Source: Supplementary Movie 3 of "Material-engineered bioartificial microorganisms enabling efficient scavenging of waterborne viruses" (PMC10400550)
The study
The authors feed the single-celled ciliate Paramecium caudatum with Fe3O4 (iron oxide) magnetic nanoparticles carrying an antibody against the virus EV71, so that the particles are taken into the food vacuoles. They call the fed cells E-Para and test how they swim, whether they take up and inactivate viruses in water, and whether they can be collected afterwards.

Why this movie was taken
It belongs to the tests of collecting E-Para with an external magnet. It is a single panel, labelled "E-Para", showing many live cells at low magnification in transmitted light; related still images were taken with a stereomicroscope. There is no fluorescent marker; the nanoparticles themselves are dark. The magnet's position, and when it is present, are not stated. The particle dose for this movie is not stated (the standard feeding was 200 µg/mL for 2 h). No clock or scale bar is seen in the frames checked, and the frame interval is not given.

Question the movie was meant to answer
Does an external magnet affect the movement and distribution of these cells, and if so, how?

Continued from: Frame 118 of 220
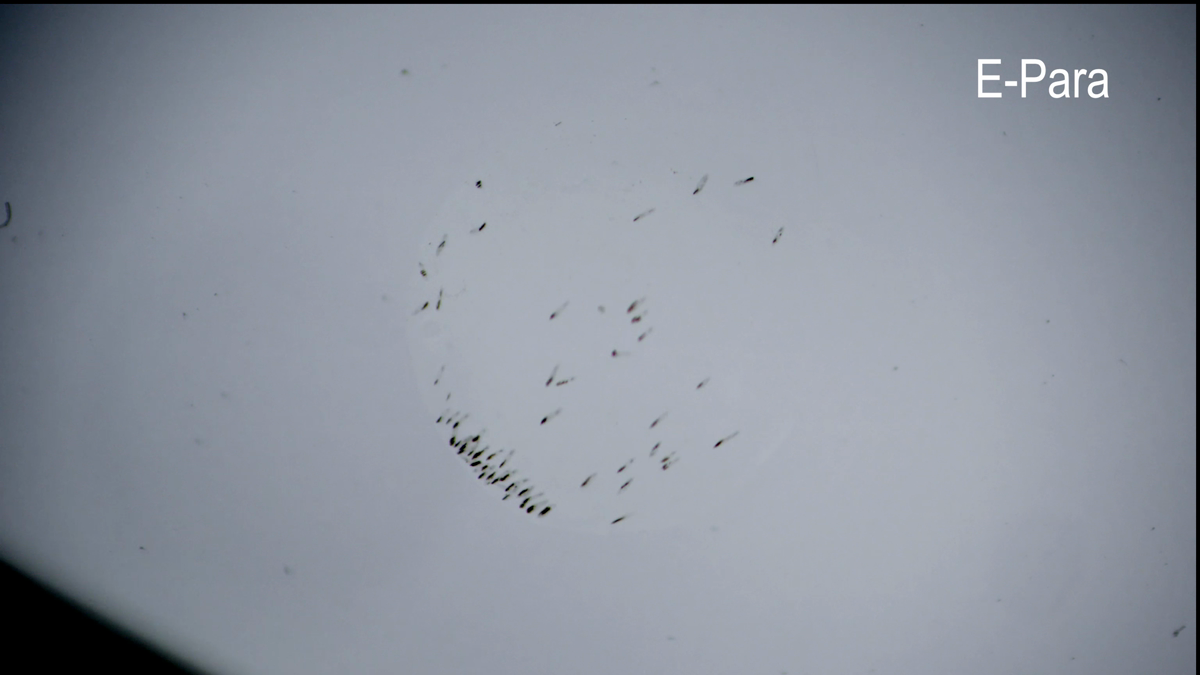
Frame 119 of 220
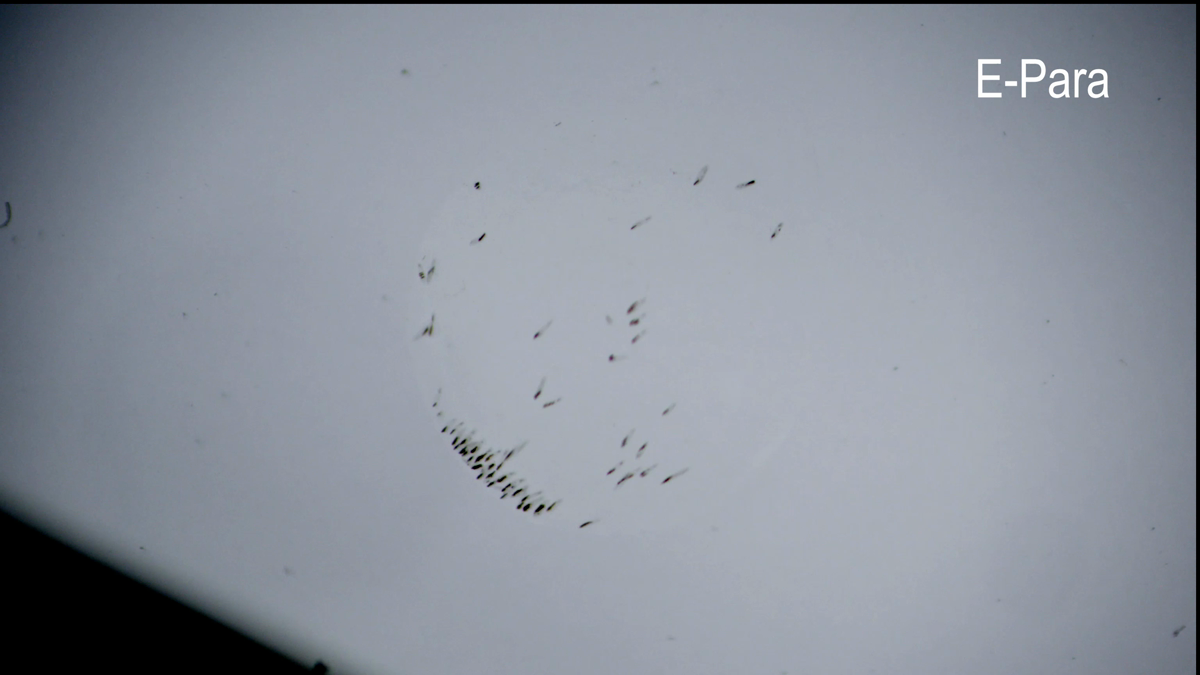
The fed cells are still being drawn into the new band, and their responses differ widely as the magnet advances in this single step. Several cells in the lower open water travel one to two body lengths toward the magnet's side, along their own long axes and dark end first. One near the band appears to merge with it, while cells on the old rim slide along the drop's edge toward it.

A small group mid-drop barely moves, although some faster cells appear to start at a similar distance from the magnet's visible edge. Distance alone is therefore a poor explanation. Probably these cells carry less iron, stick to a surface or swim against the pull. Freely swimming cells led with the pale end, so forward thrust in a cell aligned with its dark end toward the magnet would oppose the pull, and the faster cells are probably those in which towing outdoes swimming. The few cells along the upper far side also make little progress, and there a weaker field could suffice.

The established band keeps its place, probably because the drop's edge blocks further outward travel.

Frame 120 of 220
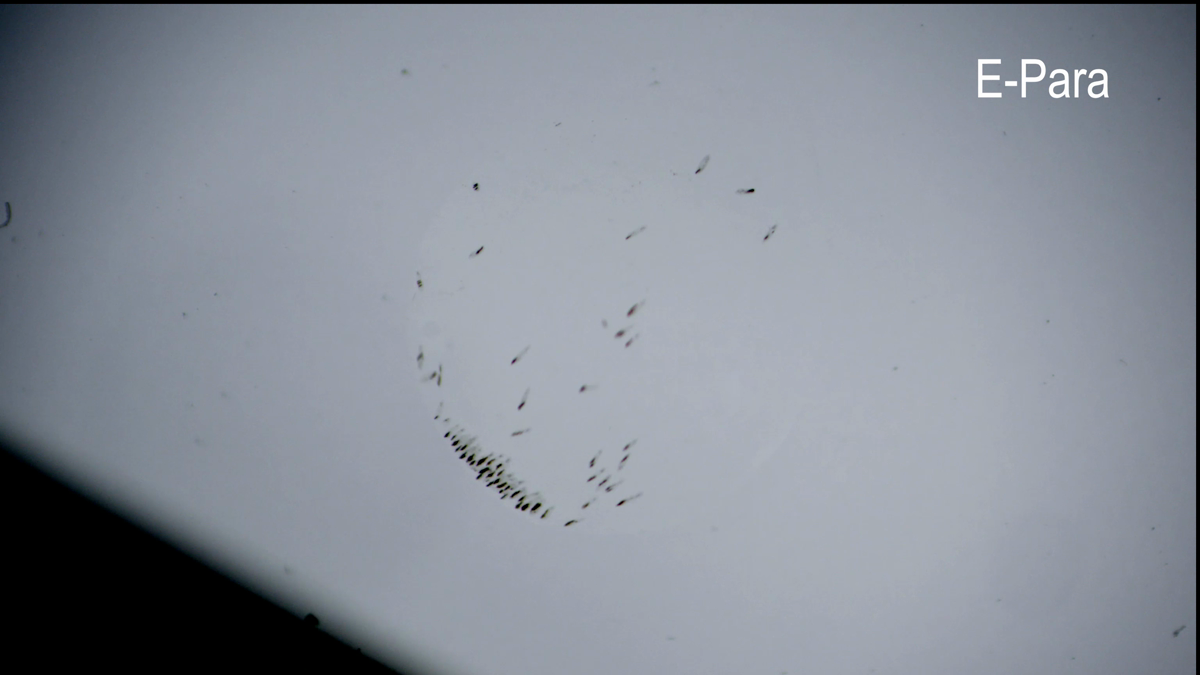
The approaching magnet continues to draw the fed cells into the new band, and the pull now seems to reach deeper into the drop. Cells in the lower open water travel about two body lengths toward it, mostly along their own axes with dark ends leading. A pale cell on the band's inner side is lost among its neighbours, while cells on the old rim slide down the edge. The established band stays in place.

The mid-drop group is splitting: its nearest cell appears to leave quickly, another shifts slightly, and the farthest barely moves. The upper cells creep or show no consistent approach. The last note dismissed distance too firmly, because progress here falls off roughly with distance from the magnet. The drop-off looks abrupt, however, so iron load, adhesion or swimming probably still matter.

A compact, very dark cell near the upper rim hardly moves, so darkness alone does not predict the response. It may be adherent, inactive or viewed end-on.

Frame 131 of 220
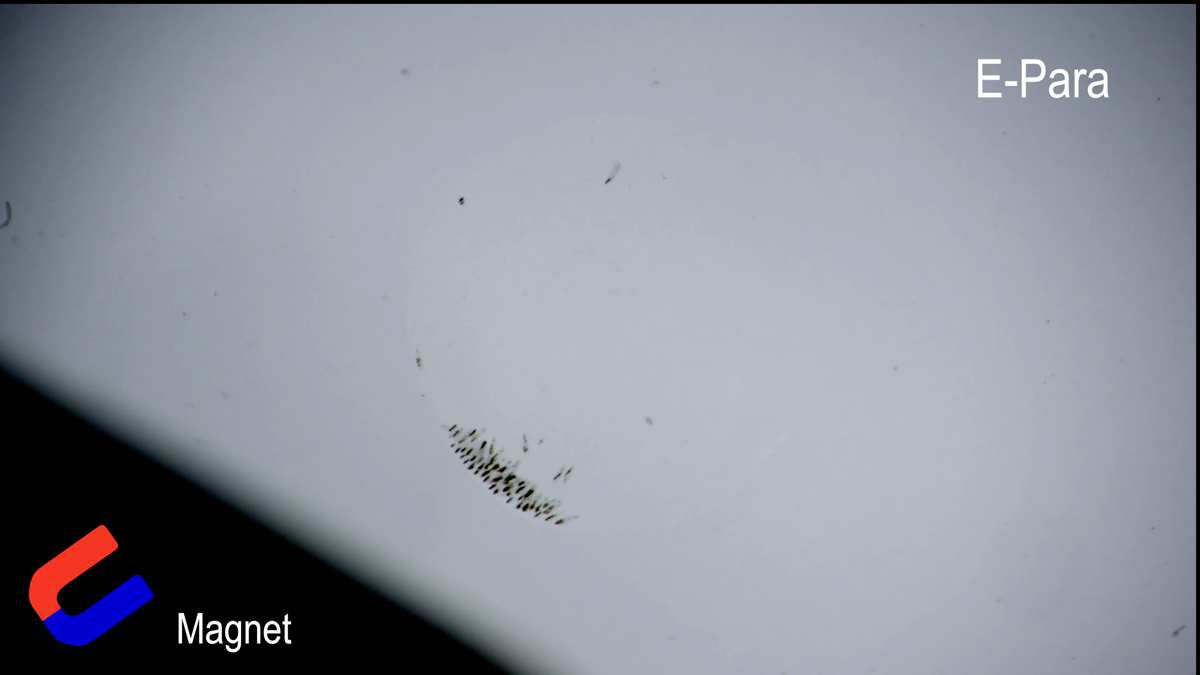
The approaching magnet has now recruited most of the fed cells that had stalled, including much of the mid-drop group and most upper cells. They cross the open drop mainly with dark ends leading, and by about frame 129 only a few remain outside the band. Recruitment spreads as the magnet draws nearer, so the stalled cells were not permanently stuck, contrary to one earlier suggestion; distance and a field too weak to overcome drag or swimming fit better. Differences in iron load may still set the order.

The band thickens inward as arrivals stack into several rows, mostly parallel and with dark ends toward the magnet, while the drop's edge blocks further travel.

The remaining cells respond unequally. One on the old rim slides several body lengths toward the band. The compact dark cell creeps about one, making firm adhesion unlikely. An upper cell moves mostly sideways although its axis points toward the magnet, perhaps because swimming or a boundary deflects it. A faint body in the open drop does not join.

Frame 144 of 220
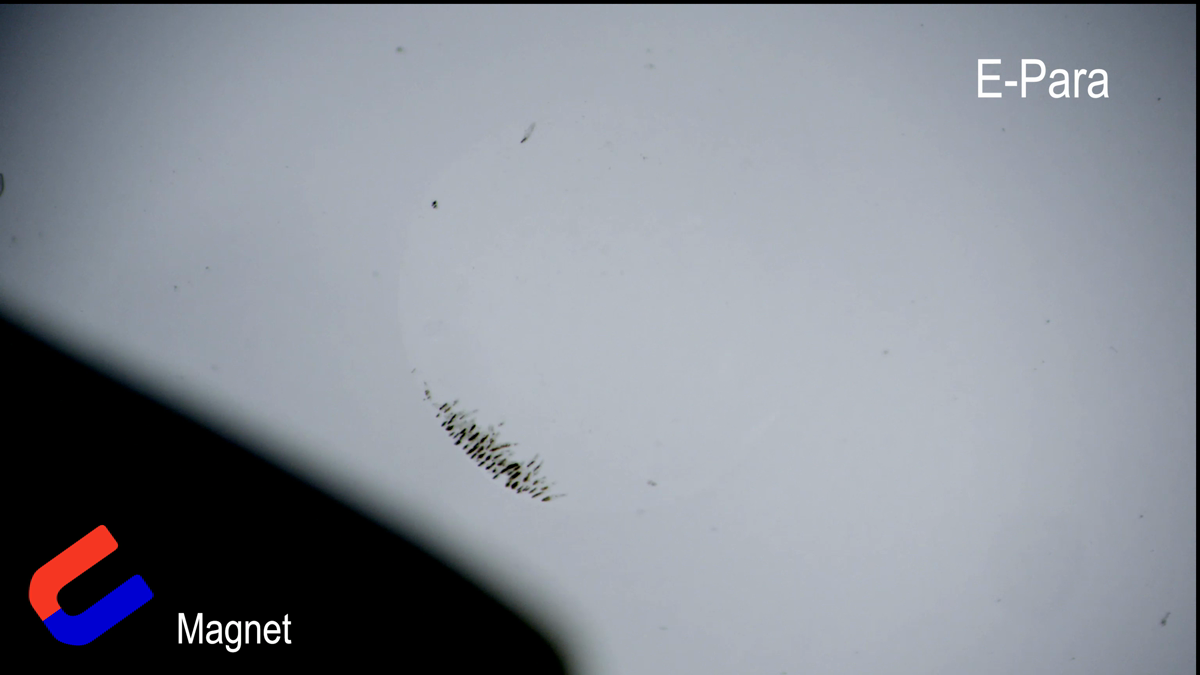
The magnet has nearly completed the second collection, and the band now stays at the same stretch of drop edge. Although the band appears to shift, debris outside the drop shifts similarly, so most of this is the preparation moving. By about frame 135 the loose cells on its inner side have packed in, with dark ends toward the magnet and pale ends inward. The old-rim cell slides two to three body lengths and nearly reaches the band's end, as expected if the edge blocks outward travel but permits sideways pull.

The compact dark cell moves about one and a half lengths toward the magnet's side, further weakening adhesion. The upper cell keeps travelling mostly sideways to its axis, so magnetic orientation and net travel need not match; swimming, flow or a boundary could deflect it.

The faint body first moves away from the band, then turns partly back. That path suggests a swimming, poorly loaded cell, though drift remains possible. The magnet's last, larger advance produces no clear further packing yet.

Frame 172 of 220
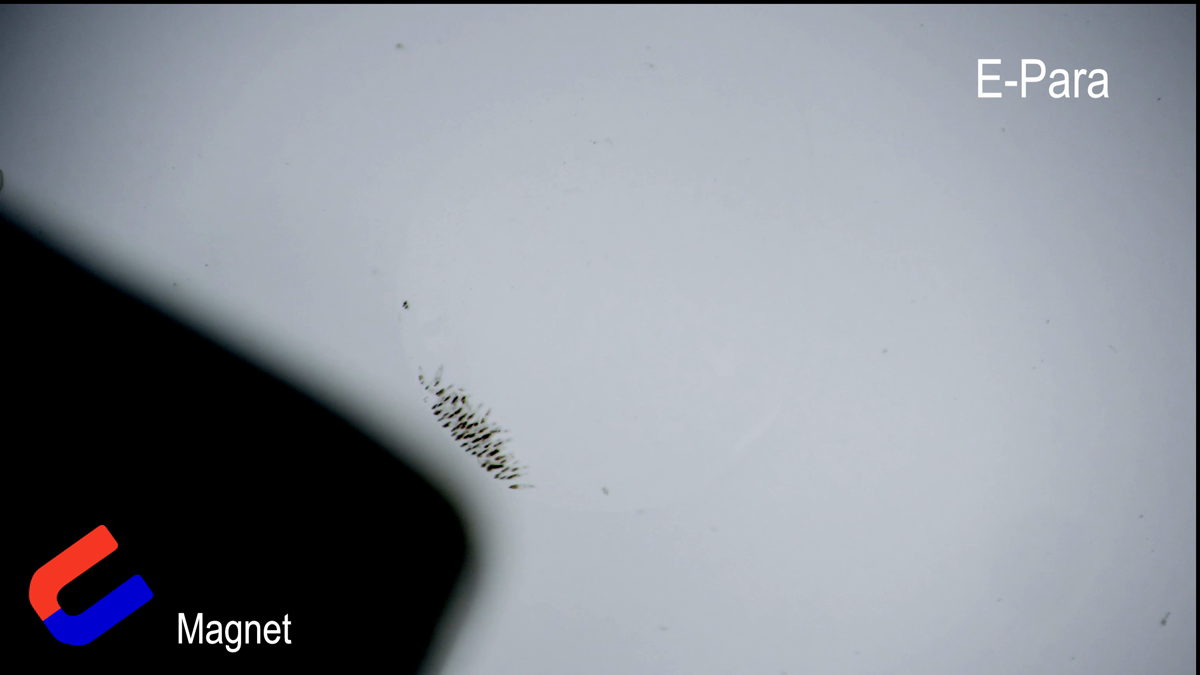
The last upper cell now joins the collection, and the route shows guidance by both magnet and drop edge. Between frames 144 and 163 this mostly pale cell first crosses to the rim dark end first, then turns and follows it down to the upper end of the band. Its axis now matches its travel, so the earlier sideways motion was temporary. It overtakes the compact dark cell while the magnet barely moves, which argues against darkness, and perhaps iron load, alone setting speed. Forward ciliary thrust is a doubtful helper, because freely swimming cells mostly led with the pale end; weaker drag on this cell, or a spell of backward swimming, could explain its lead.

The compact cell still slides about four cell lengths along the rim, but slows near the end, perhaps because less of the pull there runs along the edge, or because it drags on the surface. It shows no sign of swimming, so this is probably pure towing.

When the magnet shifts upward after about frame 165, the band's lower end draws along the rim and the band becomes shorter and deeper, again tracking the field. The faint body wanders, then drifts toward the band's side over the same frames, so weak loading or water flow remains possible.

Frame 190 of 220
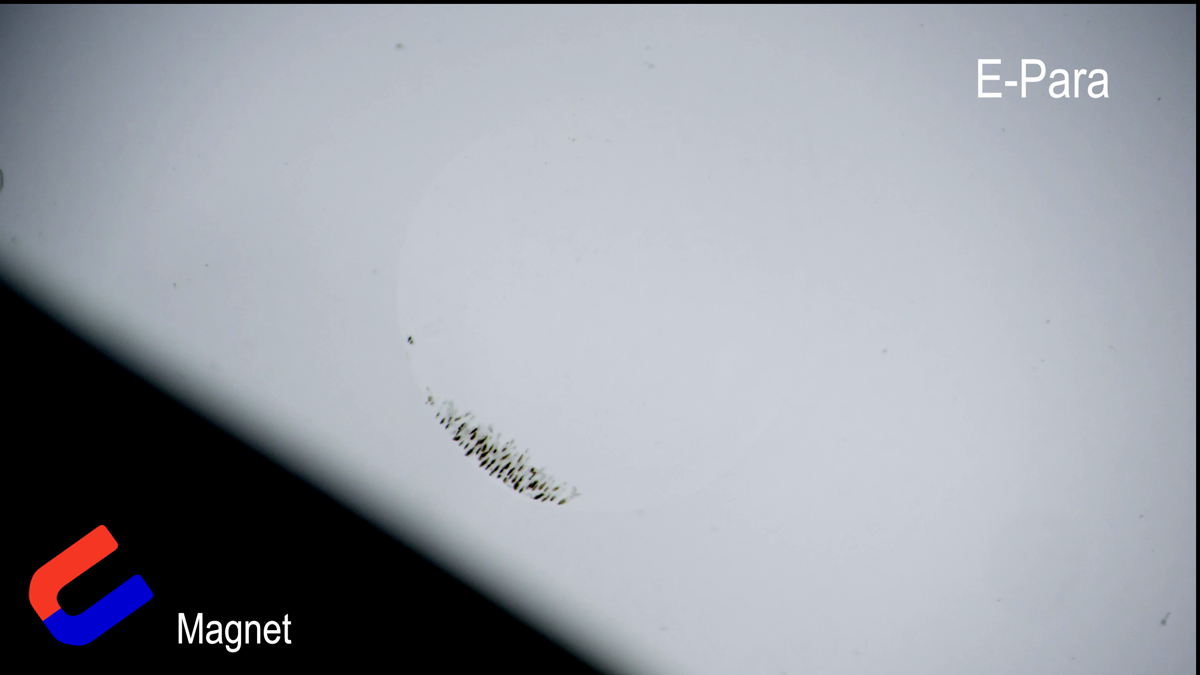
The magnet sets both where the fed cells gather and how tightly. Up to about frames 176–178 the band slides slightly up the rim with the magnet's corner. As the corner then sweeps down and out of view, the band reverses and travels down the rim, its lower end advancing about three cell lengths while its upper end moves about two. Debris outside the drop stays fixed, so the cells themselves move. The longer band now faces a flat side of the magnet, where the gradient is probably less focused, so sideways pull squeezes the cells together less and crowding or swimming can spread them.

The faint body in open water moves steadily toward the band until frame 181, then is lost at its advancing lower end. The earlier view that it failed to join needs revising: it may carry a little iron, though flow or swimming could have brought it there.

The compact dark cell creeps about one and a half lengths down the rim and keeps going while the band reverses, suggesting a weaker sideways pull or more drag.

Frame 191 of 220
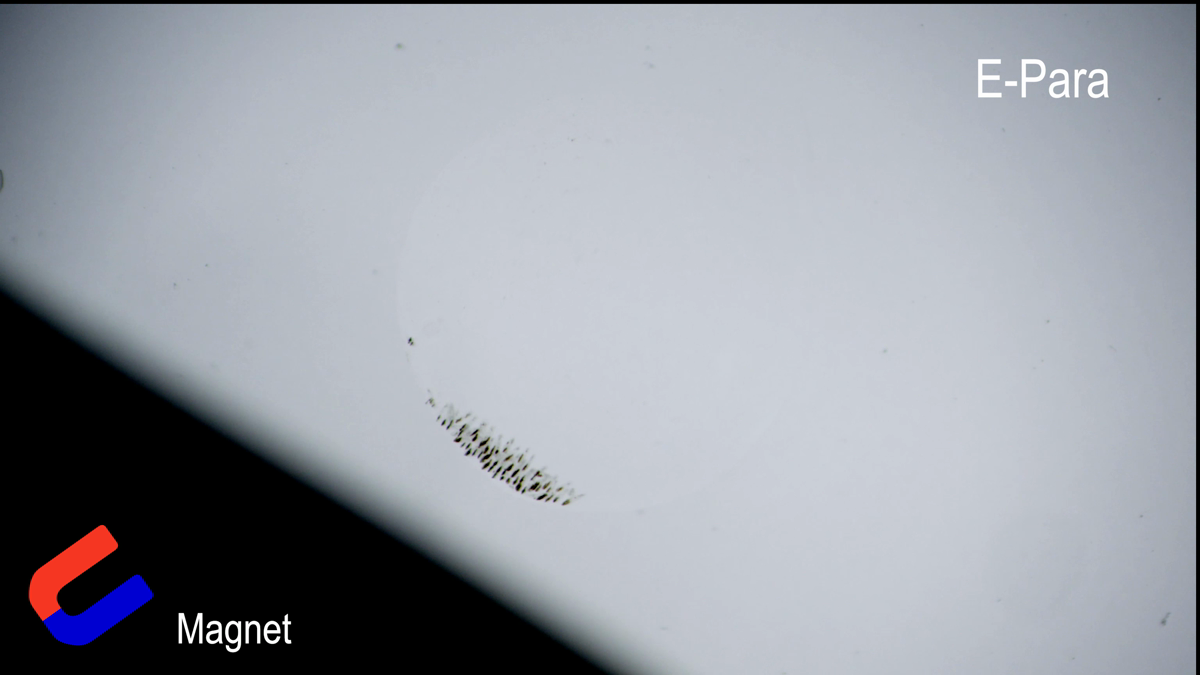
The fed cells stay held at the rim, and the band barely changes as the magnet draws back slightly, mostly on the side toward its upper end. The lower end may creep farther down the rim, but by only a fraction of a cell length, while the upper end and the compact dark cell stay essentially in place. Dark ends still face the magnet and pale ends point into the drop, so the field still appears to orient the cells.

This suggests that the slide down the rim is nearly finished and that the cells are close to the place where the drop's edge balances the pull on their iron-filled vacuoles. So small a retreat should weaken the pull only a little, and a single frame step gives swimming cells little time to leave, so the lack of dispersal says little about ciliary activity or how firmly they are held.

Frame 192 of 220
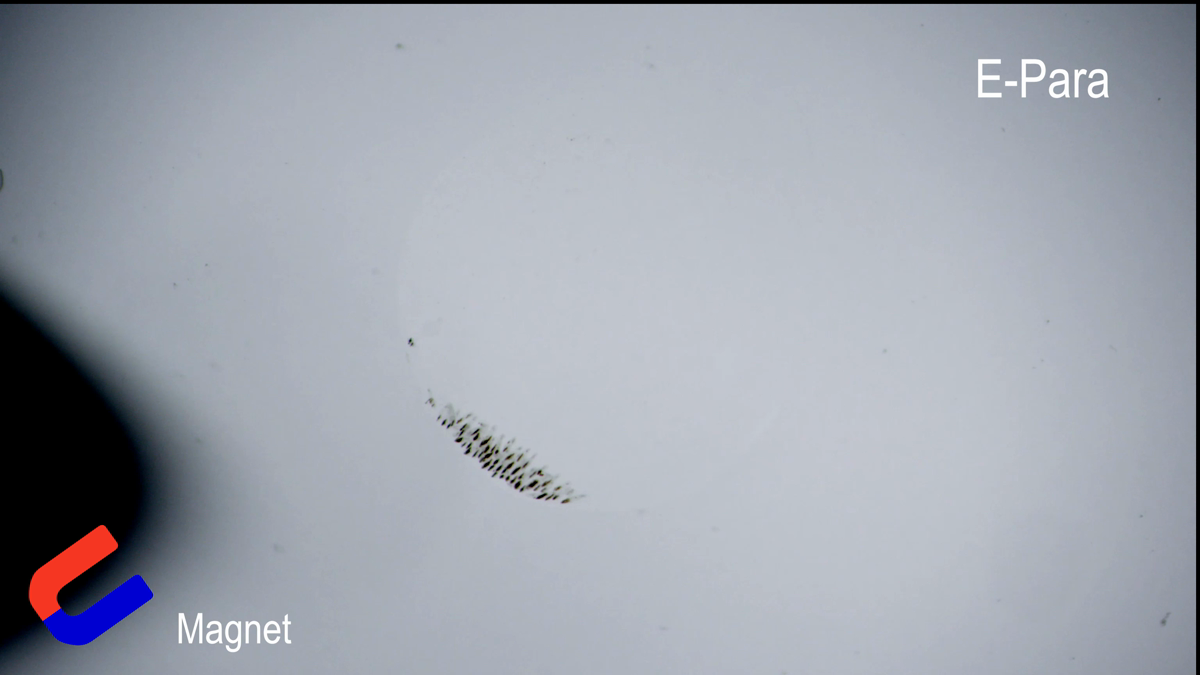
The fed cells hold their band although the magnet pulls far back within this single step, leaving only a rounded corner in view on the side of the band's upper end. Both ends of the band and the compact dark cell stay in place, and most dark ends still point outward across the rim. The pull on the iron-filled vacuoles has probably dropped steeply and swung toward the upper rim, yet no cell visibly slides that way or leaves.

As in the sharp retreat at frame 90, this need not mean strong holding: drag leaves an unpulled cell where it is, and nothing turns it unless its cilia or a field supply a torque. The magnet has simply outrun the cells, so the earlier idea that their position follows the field with little delay holds only for slower magnet movements. Whether the residual field or mere lack of time keeps the alignment cannot be told yet.

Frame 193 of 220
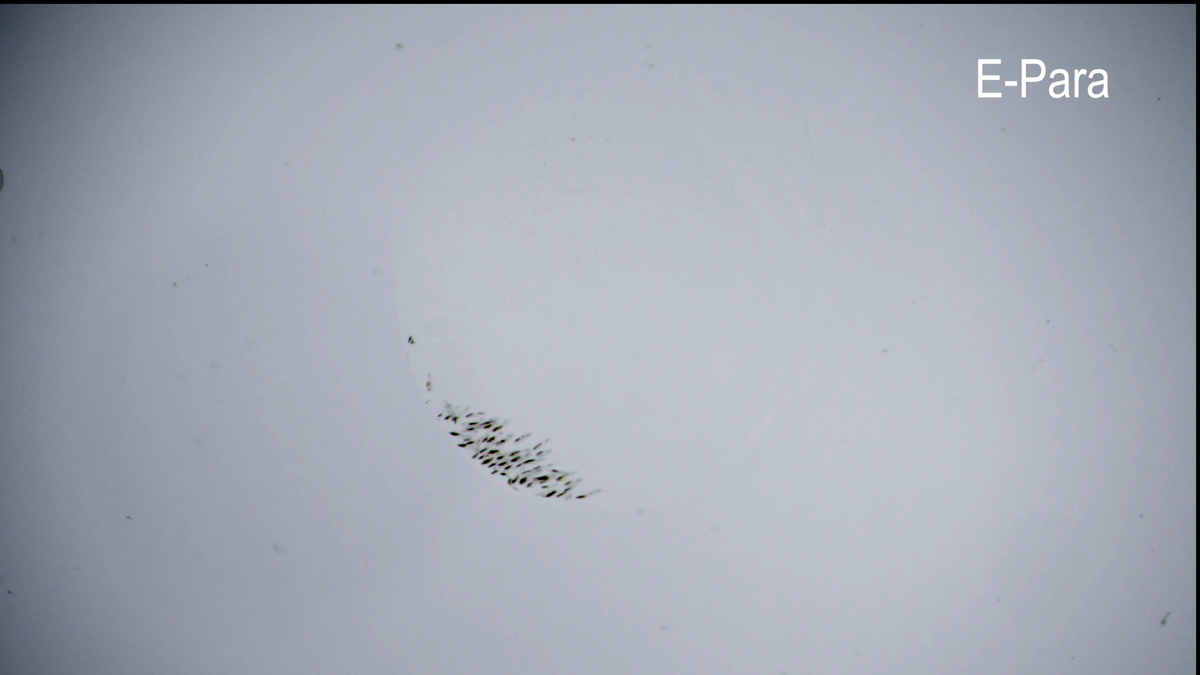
The fed cells begin to loosen from the rim as the magnet leaves the view, but they also turn together. Their long axes swing from steeply across the rim to a shallower shared diagonal, with most dark ends now pointing more toward the side where the magnet withdrew. Cells released to swim independently should lose a common direction, so this shared turn suggests that a field from the unseen magnet still supplies a torque on their iron-filled vacuoles, even if its pull has become too weak to pack them. This favours a residual field over mere lack of time as the reason alignment persists, the question left open at frame 192.

Gaps widen, and several cells sit slightly farther into the drop, probably through ciliary swimming, though turning alone could open some gaps. A pale cell at the band's upper end shifts a short way up the rim, while the compact dark cell barely moves. Dispersal has only started.

